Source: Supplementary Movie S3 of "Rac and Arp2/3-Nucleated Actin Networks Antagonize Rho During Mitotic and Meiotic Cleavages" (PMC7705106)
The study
The authors change the activity of the small GTPase Rac and of the Arp2/3 complex, which nucleates branched actin, in sea urchin embryos and sea star oocytes, and test what this does to cell division.

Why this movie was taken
It compares three forms of sea urchin Rac during the first division of Lytechinus variegatus embryos. Fertilized eggs were co-injected with recombinant Lifeact-GFP (grayscale; labels actin filaments) and Rac mRNA. Three labelled panels, one embryo each: left, wild-type (WT) Rac; middle, Q61L, constitutively active Rac; right, Q61L/F37A, the active form with a second mutation meant to block binding to the WAVE complex and so activation of Arp2/3. In these cells Lifeact labels surface microvilli and their rootlets, the cortex, cytoplasmic actin and, before nuclear envelope breakdown, a perinuclear rim. Confocal imaging, one frame every 30 s, 57 frames (about 28 min). No clock or scale bar is printed.

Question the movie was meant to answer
Does the form of Rac expressed affect actin organization and cell division in the first cell cycle, and if so, how do the three embryos differ?

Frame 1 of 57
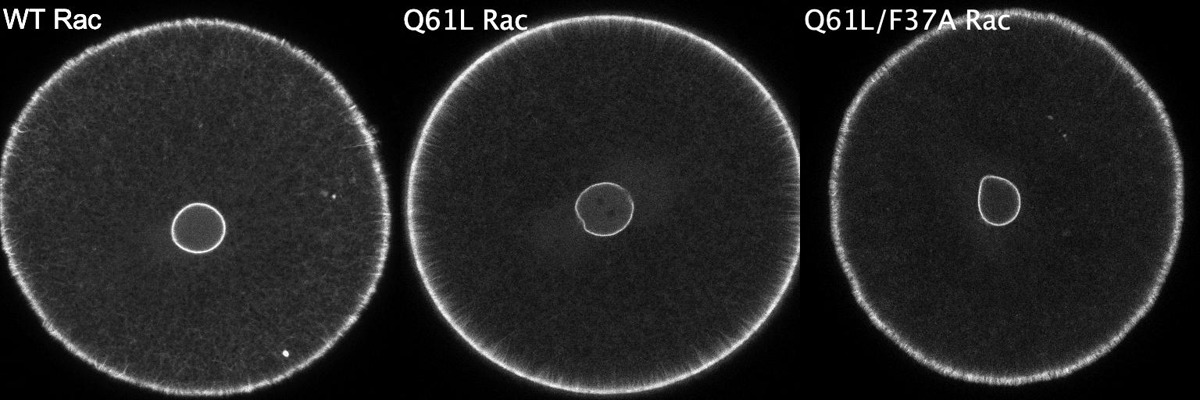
Three fertilized sea urchin eggs sit in their first cell cycle, all before nuclear envelope breakdown: each single, undivided cell still has an intact nucleus outlined by Lifeact's perinuclear actin rim. The nuclei of the two active-Rac embryos are already slightly out of round, indented in Q61L and pointed in Q61L/F37A, perhaps from the pull of astral microtubules. The faint haze flanking the Q61L nucleus on opposite sides is probably the two centrosomal regions, which would suit late prophase.

Normally the nucleus breaks down, the spindle separates the chromosomes, and its microtubules direct RhoA to the equatorial cortex, where formin-built actin and myosin II constrict the cell. Rac opposes this in other cells, through WAVE and Arp2/3, which build branched actin; so the experiment asks whether locked-on Rac blocks division, and whether it needs the WAVE route to do so.

Actin architecture already differs. The WT egg has a short microvillar fringe, with fine filaments and mottled actin in its cytoplasm. Q61L has a brighter, smoother cortex with long actin bundles, probably microvillar rootlets, reaching inward. Q61L/F37A keeps a distinct microvillar fringe with few inward bundles, as if closer to WT. Overall brightness could also reflect how much Lifeact each egg received.

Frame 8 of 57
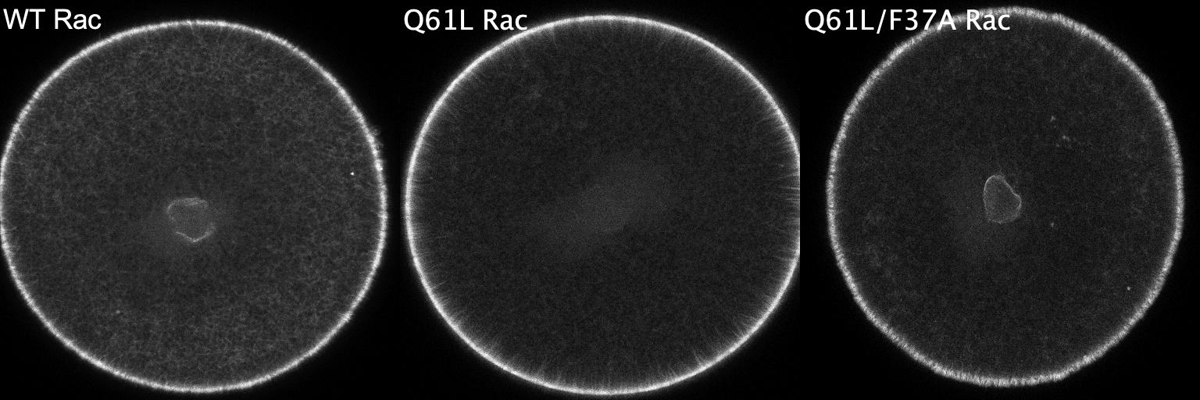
All three embryos have now entered mitosis: over about 3.5 minutes their nuclear envelopes break down and the perinuclear actin shell is lost. Active Rac, with or without the WAVE-binding mutation, therefore does not block this step. Q61L goes first, its rim fading early and then vanishing. The WT nucleus stays round, then buckles, and its rim breaks into fragments. Q61L/F37A crumples last and is still partly outlined. This order probably reflects where each egg was in its cycle when filming began, so later events are best timed from each embryo's own breakdown.

In Q61L, the two hazes flanking the nucleus have merged into one elongated zone, supporting the centrosome reading; this is probably the yolk-poor region where the spindle assembles.

As WT enters mitosis, its cytoplasmic actin forms a coarser, more visible meshwork and its cortical fringe thins, suggesting actin remodelling. Q61L keeps its smooth, bright cortex and inward bundles, and Q61L/F37A its thick fringe. No embryo shows a furrow yet.

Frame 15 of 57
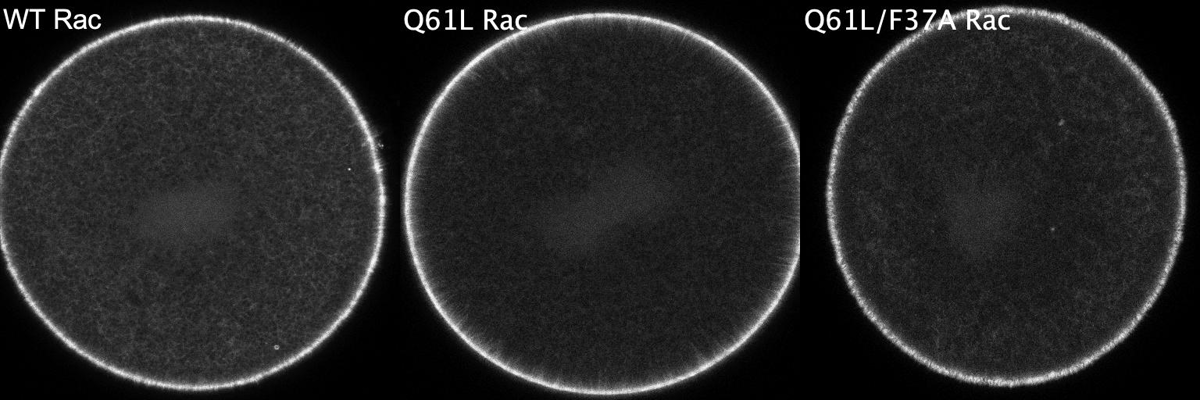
All three embryos are now in mitosis with dissolved nuclei and are probably building or using spindles. The last perinuclear actin goes within about 1.5 minutes in both WT and Q61L/F37A, its shell fading in place, so those two run nearly in step, with Q61L ahead. In WT the region where the nucleus lay becomes an elongated, filament-free zone, probably the spindle and its poles, which exclude yolk and the actin meshwork. In Q61L the zone keeps its length over these 3.5 minutes and only narrows slightly at its middle, so its asters are not yet moving apart. That fits a spindle still assembling or holding at metaphase; Lifeact does not show chromosomes, so the stage is inferred. The Q61L/F37A zone stays compact, perhaps because its spindle is tilted to the optical plane.

Around it, WT cytoplasm keeps a meshwork of fine filaments, and Q61L/F37A gains faint mottled actin toward its periphery while its fringe becomes somewhat thinner. Q61L shows little such cytoplasmic actin and keeps its bright cortex and inward bundles, perhaps because active Rac holds actin at the surface. No furrow has started, so division itself is still untested.

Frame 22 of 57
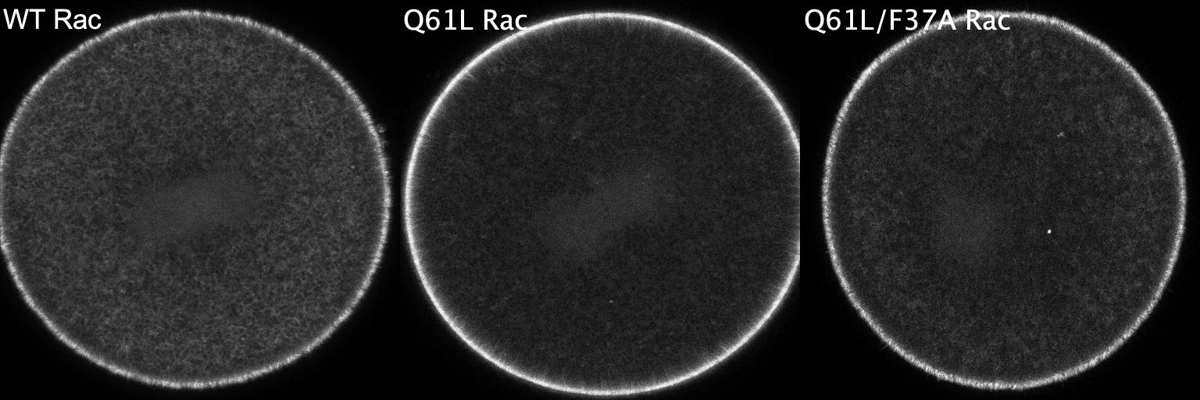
Mitosis is advancing in all three embryos, and over these 3.5 minutes WT redistributes its actin most clearly. WT cytoplasm fills with a denser, brighter filament meshwork while its cortex dims and thins until individual microvilli stand out. This opposite change suggests that mitosis releases cortical actin, or the nucleators that build it, into the cytoplasm, although Lifeact cannot show where the filaments came from. The WT spindle zone also lengthens and stays free of filaments, which fits asters growing toward anaphase.

Q61L/F37A shows a weaker version: patchy filaments build up around its periphery as its fringe thins slightly. Q61L shows almost none of this. Its cortex stays bright and its cytoplasm nearly empty, although its inward bundles become shorter and fainter, so that cortex is not entirely static. Active Rac working through WAVE may be keeping actin at the surface, or this embryo may simply make the exchange later.

The Q61L spindle zone is now somewhat two-lobed yet changes little, and the embryo, first to lose its nucleus, has no furrow. Neither of the others has one, so delay cannot yet be told from failure.

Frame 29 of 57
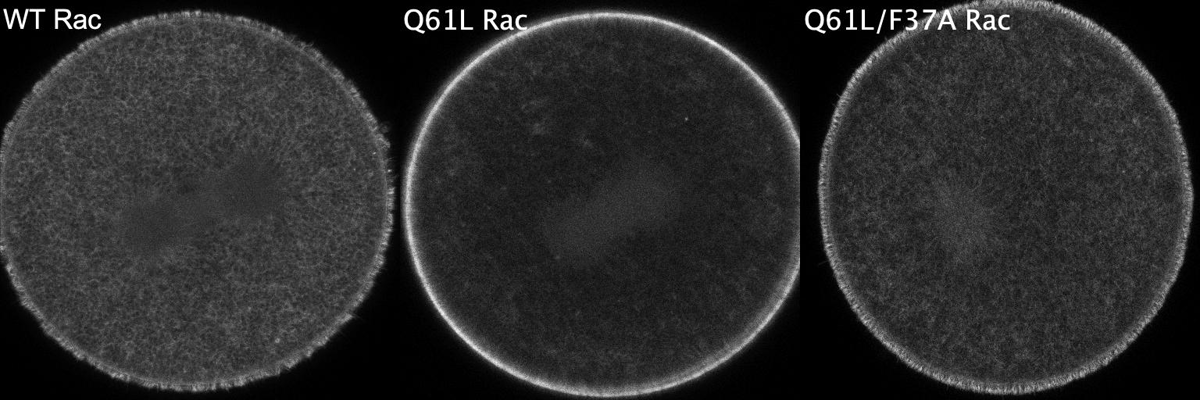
WT has probably passed into anaphase: in the last 1 to 1.5 minutes its spindle zone resolves into two round, filament-poor asters joined by a narrow bridge, with cytoplasmic filaments radially aligned around them. Its meshwork is now about as dense, and its cortex about as dim, as either becomes. Growing astral microtubules probably exclude or comb the actin meshwork as they spread toward the cortex, where they will help position a furrow.

Q61L/F37A now makes the same actin shift, so its earlier response looks delayed rather than simply weaker. Its meshwork spreads inward, a single radial array sharpens around the compact zone, and its cortex dims into a looser fringe of separate microvilli. One aster without a partner supports a tilted spindle.

Q61L only begins to follow. Its cortex remains a smooth, bright band but has started to lose intensity, its inward bundles continue to fade, and sparse actin patches gather in the cytoplasm just beneath the surface, where the Q61L/F37A meshwork also first appeared. Its elongated zone neither separates nor gains radial filaments. Although this embryo lost its nucleus first, its mitotic actin cycle now runs behind the others, so its spindle may be held or slow before anaphase. No embryo has furrowed.

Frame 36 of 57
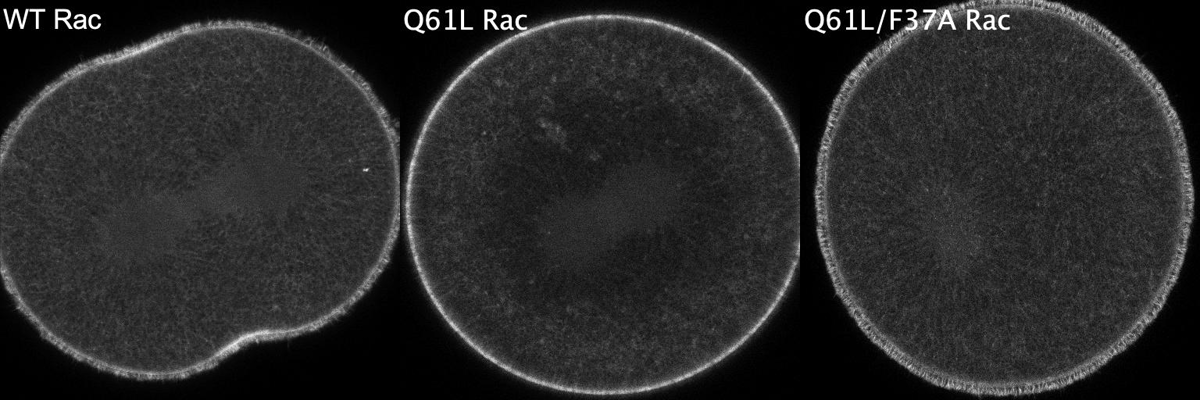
WT begins cytokinesis. Its cortex sinks inward midway between the two asters, first on one side and within about a minute on the opposite side too, while the cell lengthens along the spindle axis. Actin brightens along both indentations, as expected if astral and spindle signals have activated RhoA there and a formin–myosin II ring is contracting. Just beforehand, WT's cytoplasmic meshwork dims and its cortex sharpens into a continuous line, suggesting that actin returns to the surface at mitotic exit.

Q61L/F37A follows: its radial array spreads toward the cortex and its fringe thickens, but no furrow shows, perhaps because it is slightly later or its division plane is tilted.

Q61L lost its nucleus first yet stays round, so counted from nuclear breakdown it is overdue. But it is only now going through the actin exchange that WT completed several minutes ago: its cortical band thins and dims strongly, patchy actin builds up around the periphery, and an actin-poor halo widens around a zone that is only starting to lengthen. Unlike WT's, its meshwork stays near the surface. The missing furrow may therefore reflect, at this point, a slow mitosis rather than a cortex that cannot contract.

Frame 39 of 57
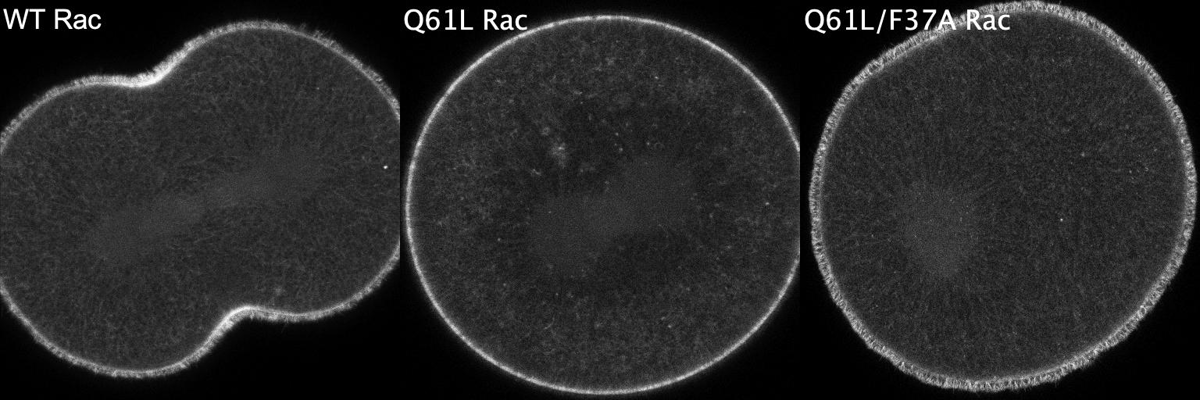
WT's contractile ring is now closing: over 1.5 minutes both furrows deepen steadily and the cell takes on a dumbbell shape. Actin concentrates further at each furrow base, as expected if RhoA, formin and myosin II sustain a narrow equatorial band; microvilli crowded together by the ingressing surface probably add to the signal. The filament-poor zone stretches along the division axis with a thinner middle, fitting asters that move apart in anaphase B and telophase.

Q61L now shows its first anaphase-like change. Its filament-poor zone lengthens by roughly a tenth to a sixth, its two lobes round out and a waist forms between them, as if asters were growing and moving apart. Its cortex reaches its dimmest and its peripheral cytoplasmic actin its brightest, a state WT reached about four minutes earlier, and patches and bright puncta enter the dark halo. It remains round, with no local cortical enrichment that would mark an equator, but by this slower schedule a furrow would not yet be due.

In Q61L/F37A the fringe stays thick, the single aster region enlarges, and one side of the cell flattens slightly. That may be the start of furrowing, but without an indentation it is not yet decisive.

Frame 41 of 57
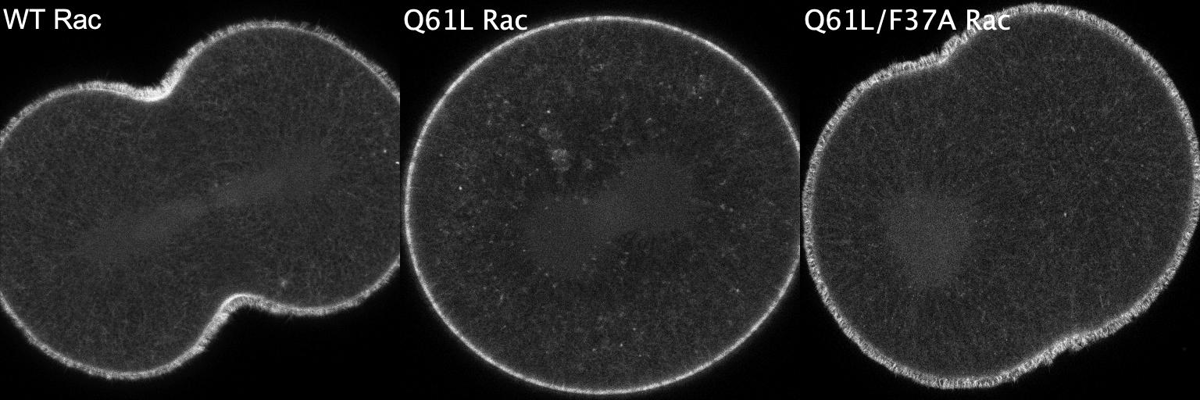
Q61L/F37A starts cytokinesis, so locked-on Rac does not by itself prevent furrowing when its WAVE-binding site is mutated. Within a minute the earlier flattening sharpens into an indentation and a second forms on the opposite side, while the cell lengthens across that plane. The furrow leaves the visible aster in one half, supporting a tilted spindle whose partner lies out of focus in the other. Microvilli crowd and buckle at the notches, as expected if a contractile ring beneath them is shortening. Actin is not yet as concentrated there as in WT, perhaps only because this furrow is younger: it comes a few minutes after WT's, despite similar nuclear breakdown times.

WT's ring keeps closing and its spindle midzone narrows.

Q61L still shows no indentation or equatorial actin enrichment. Its lobes keep moving apart, faint radial texture surrounds them, and its cortex begins to recover brightness as peripheral actin falls, the turn WT made just before it furrowed. On that slower schedule Q61L should be about to furrow, so the next few minutes test whether its cortex can respond.

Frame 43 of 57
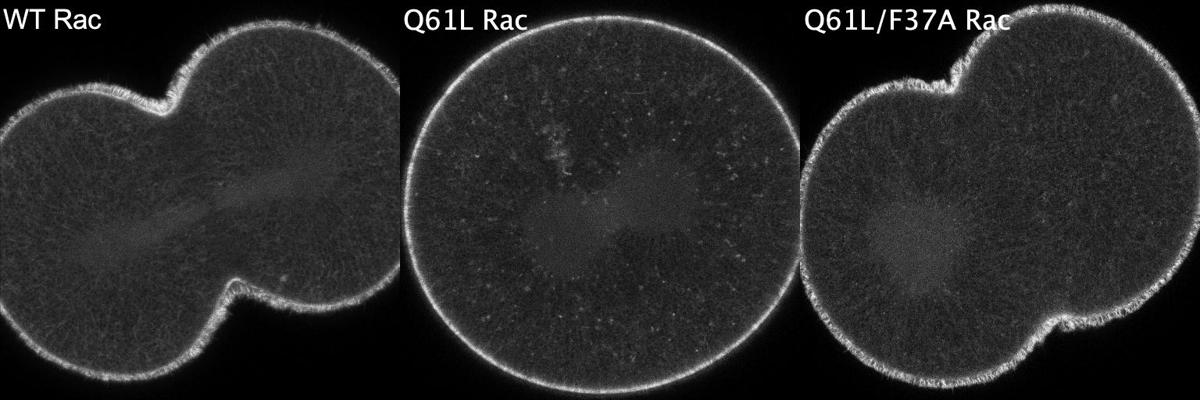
Q61L/F37A's contractile machinery is now working strongly: within a minute its shallow notches become sharp, opposed furrows that narrow the cell faster than WT's advance over the same minute. Actin brightens at the furrow bases and crowded microvilli pile up beside them, so the weak enrichment seen earlier probably did reflect a young furrow. Active Rac that cannot engage WAVE is thus compatible with vigorous ingression, not just furrow initiation.

WT's furrows keep advancing and turn from rounded dips into sharper clefts, as expected while a ring closes around the thin midzone.

In Q61L the two lobes become rounder and edge further apart, with a clearer waist between them and radial striations around them, which strengthens the case that its asters are growing and separating. The waist is a little brighter than the lobes, perhaps where the spindle midzone lies. Small actin puncta and short filaments scatter through the cytoplasm, and the cortex goes on brightening evenly. A furrow should be due about now by its delayed actin cycle, yet none of the added cortical actin gathers at an equator.

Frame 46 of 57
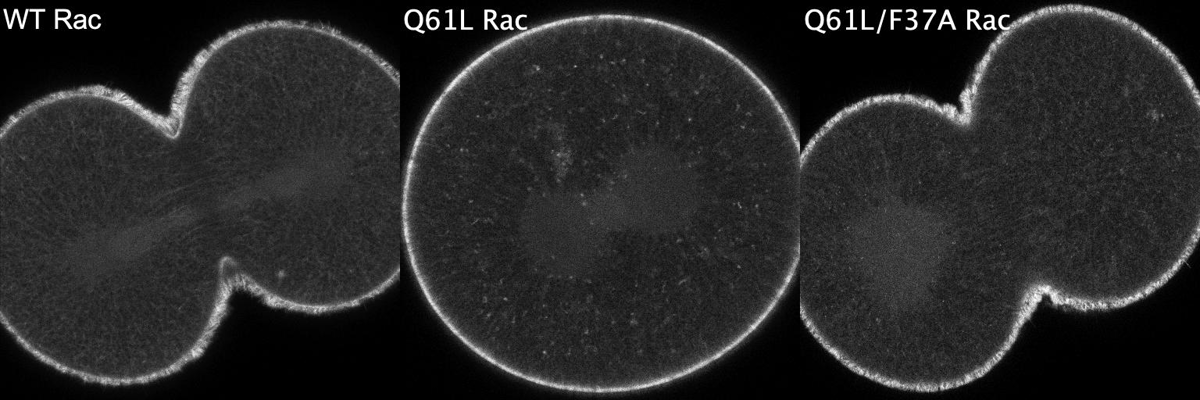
Both dividing embryos are driving their contractile rings inward at sustained speed over this 1.5 minutes. The Q61L/F37A neck narrows by roughly a quarter and still closes a little faster than WT's in this plane, so active Rac without WAVE binding supports continued ingression. Its microvilli pack along the steepening furrow walls and actin thickens at the furrow tips, as expected when a ring draws surface inward faster than microvilli can rearrange.

In WT, the furrow tips fold into narrow clefts. The filament-poor bridge between the asters thins and nearly breaks, while fine filaments sweep lengthwise through the neck. Probably the asters are moving apart while the spindle midzone compacts, and actin fills the space they leave.

Q61L goes on as if leaving mitosis. Its lobes have nearly stopped separating, its cortex regains brightness evenly all round while peripheral cytoplasmic actin falls, and scattered puncta persist. WT had a furrow by the same point in its own actin cycle; Q61L has none, even after allowing for its lag of about four minutes. A general delay alone therefore explains less than before.

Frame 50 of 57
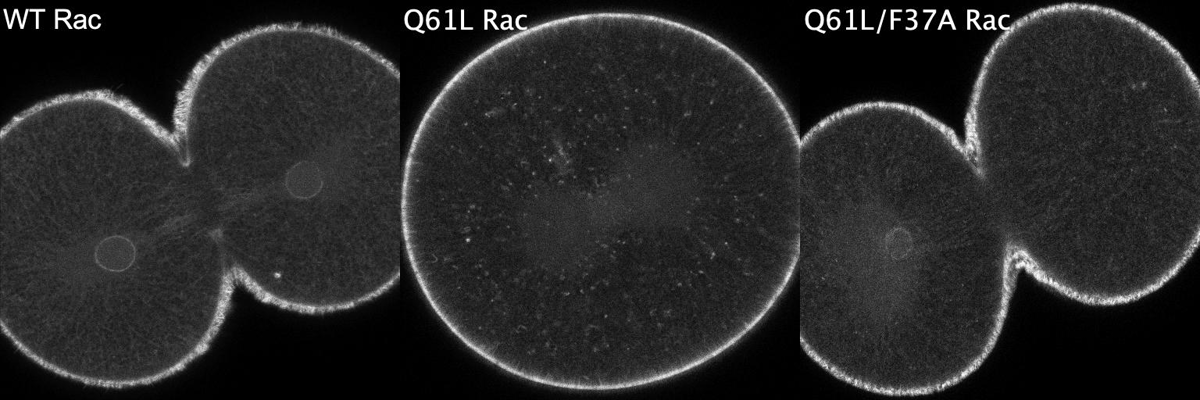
WT and Q61L/F37A are leaving mitosis while their rings keep closing: both rebuild nuclei and the perinuclear actin shell lost at breakdown. Two WT daughter nuclei emerge as faint discs, then gain crisp rims within about a minute. Q61L/F37A shows one smaller rim almost simultaneously, on the furrow-facing side of its aster, as expected if chromosomes trail the centrosome. Its partner is probably out of focus. Similar breakdown and re-formation times suggest that its later furrow was mainly a lag in cytokinesis, not in the cell cycle, although tilt could contribute.

Q61L/F37A's neck more than halves in this plane and nearly matches WT's, its furrow walls extending as thin, deep clefts. WT's bridge of spindle midzone fades.

Q61L neither furrows nor shows a nuclear rim, although it broke down first. The brighter waist between its lobes fades slightly, and short inward bundles begin to reappear along a recovering cortex, so it is still changing in the direction of mitotic exit. Its nuclei may be out of plane or unlabelled, but since its actin exchange and aster separation ran about four minutes behind WT's, late nuclear re-formation is the simpler reading.

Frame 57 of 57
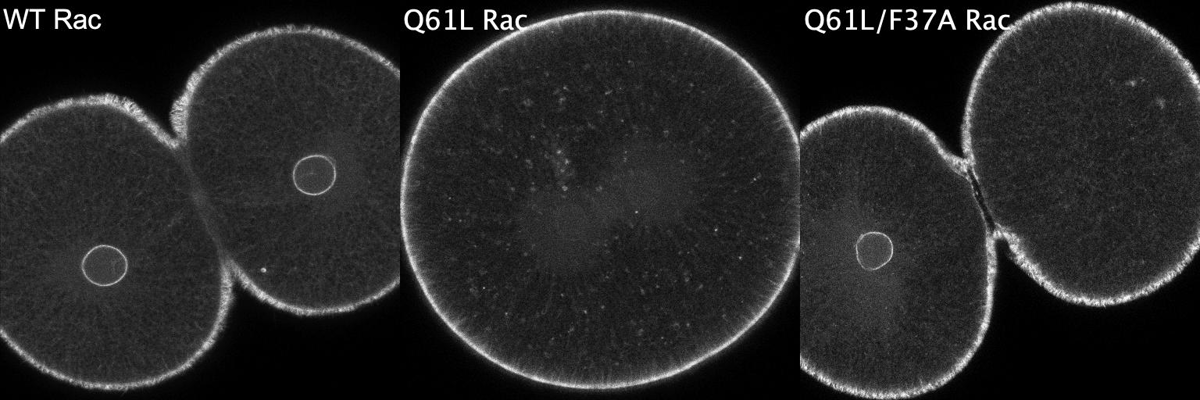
WT and Q61L/F37A finish ingression and move into interphase as two-celled embryos. Q61L/F37A's neck closes first: within 30 seconds a thin actin boundary crosses it, then two membranes part around a dark, actin-poor cleft. This new surface carries far less actin than the microvillar outside, probably because newly inserted membrane has few microvilli. WT follows about two minutes later with a faint continuous boundary. One plane cannot show abscission. Their visible nuclei grow and their perinuclear actin rims brighten, as expected while envelopes re-form and nuclei expand.

Q61L re-forms nuclei without dividing. From about 26.5 minutes a faint disc emerges in each lobe, and in the last minute both gain thin, weak rims, leaving two nuclei close together in one round cell. Its inward bundles lengthen again and cytoplasmic puncta decline, further signs of mitotic exit. It took about 26 minutes from nuclear breakdown to re-formation, against about 21 in WT and Q61L/F37A, so its mitosis was slow but probably did segregate chromosomes.

The other two embryos furrowed several minutes before their nuclei returned; Q61L passed that point with a uniform cortex. Cytokinesis therefore fails here, rather than merely running late, and only with active Rac able to bind WAVE. This supports Rac–WAVE–Arp2/3 branched actin opposing cortical contraction, although unequal expression and single embryos remain caveats.

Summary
A dividing egg must coordinate its nucleus, asters and cortical actin. Normally asters and spindle activate RhoA at the equator, where formin-built actin and myosin II constrict the cell. All three embryos lose their perinuclear actin shells by about 5.5 min, Q61L first. As WT proceeds through mitosis (about 8–14 min), its cortex dims while a cytoplasmic actin meshwork builds, then aligns radially around two separating, filament-poor asters. Q61L/F37A does the same one to two minutes later. Q61L starts with a smooth, bright cortex and makes the exchange about four minutes after WT: its cortex is dimmest near 18 min, and its cytoplasmic actin stays patchy and peripheral. WT furrows by 17.5 min, with actin concentrating at the furrow base, and Q61L/F37A by 20 min. Both furrows deepen while microvilli crowd along their walls. Nuclear actin rims return by about 24.5 min, and by 28 min each has two cells, though abscission cannot be judged. In Q61L the two presumed asters move apart from about 18 to 23 min, the cortex recovers evenly, and two weak nuclei re-form at 27–28 min, but no furrow appears.

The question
Yes, the form of Rac matters. WT divides with a microvillar cortex and a dynamic cytoplasmic meshwork. Q61L has a smooth cortex with inward actin bundles, a late and sparse meshwork, a slower mitosis, and two nuclei in one undivided cell. Q61L/F37A largely restores WT actin organization and divides, somewhat late. Frames 1 and 22 show the actin differences, frames 39 and 43 furrowing, and frame 57 the outcome. Because Q61L re-forms nuclei without a furrow, its cytokinesis has failed rather than merely being late. The movie answers clearly for these embryos, but only partly for mechanism. It supports active Rac blocking cytokinesis through WAVE–Arp2/3, and in mammalian structures F37 of Rac1 does lie at contacts with the WAVE complex (PMC9481577). But it shows neither RhoA, myosin nor Arp2/3, and F37A could affect other partners. One embryo per condition and unmeasured expression remain limits.

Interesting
1. Cortical and cytoplasmic actin change in opposite directions during mitosis in all three embryos, but in Q61L the exchange is late and stays near the surface. Both pools may compete for monomers or nucleators, with active Rac slowing release from the cortex. The pattern is clear but the cause uncertain; photoactivating cortical actin and acutely inhibiting Arp2/3 would test it.

2. Q61L loses its nucleus first yet re-forms nuclei last, about 26 min later against about 21 min in the others, and with weaker rims. Active Rac may prolong mitosis, or this egg may simply be slower or more affected by injection. Confidence in the delay is high for this embryo and low as a general effect; histone and tubulin markers in many embryos would separate these.

3. Q61L/F37A furrows after WT yet closes first, although nuclear timing is similar. Residual Rac signalling through other effectors might delay furrow initiation without weakening the ring, but a tilted division plane could distort timing. Confidence is low to moderate; three-dimensional ring measurements with RhoA and myosin reporters, in many expression-matched embryos, would test it.

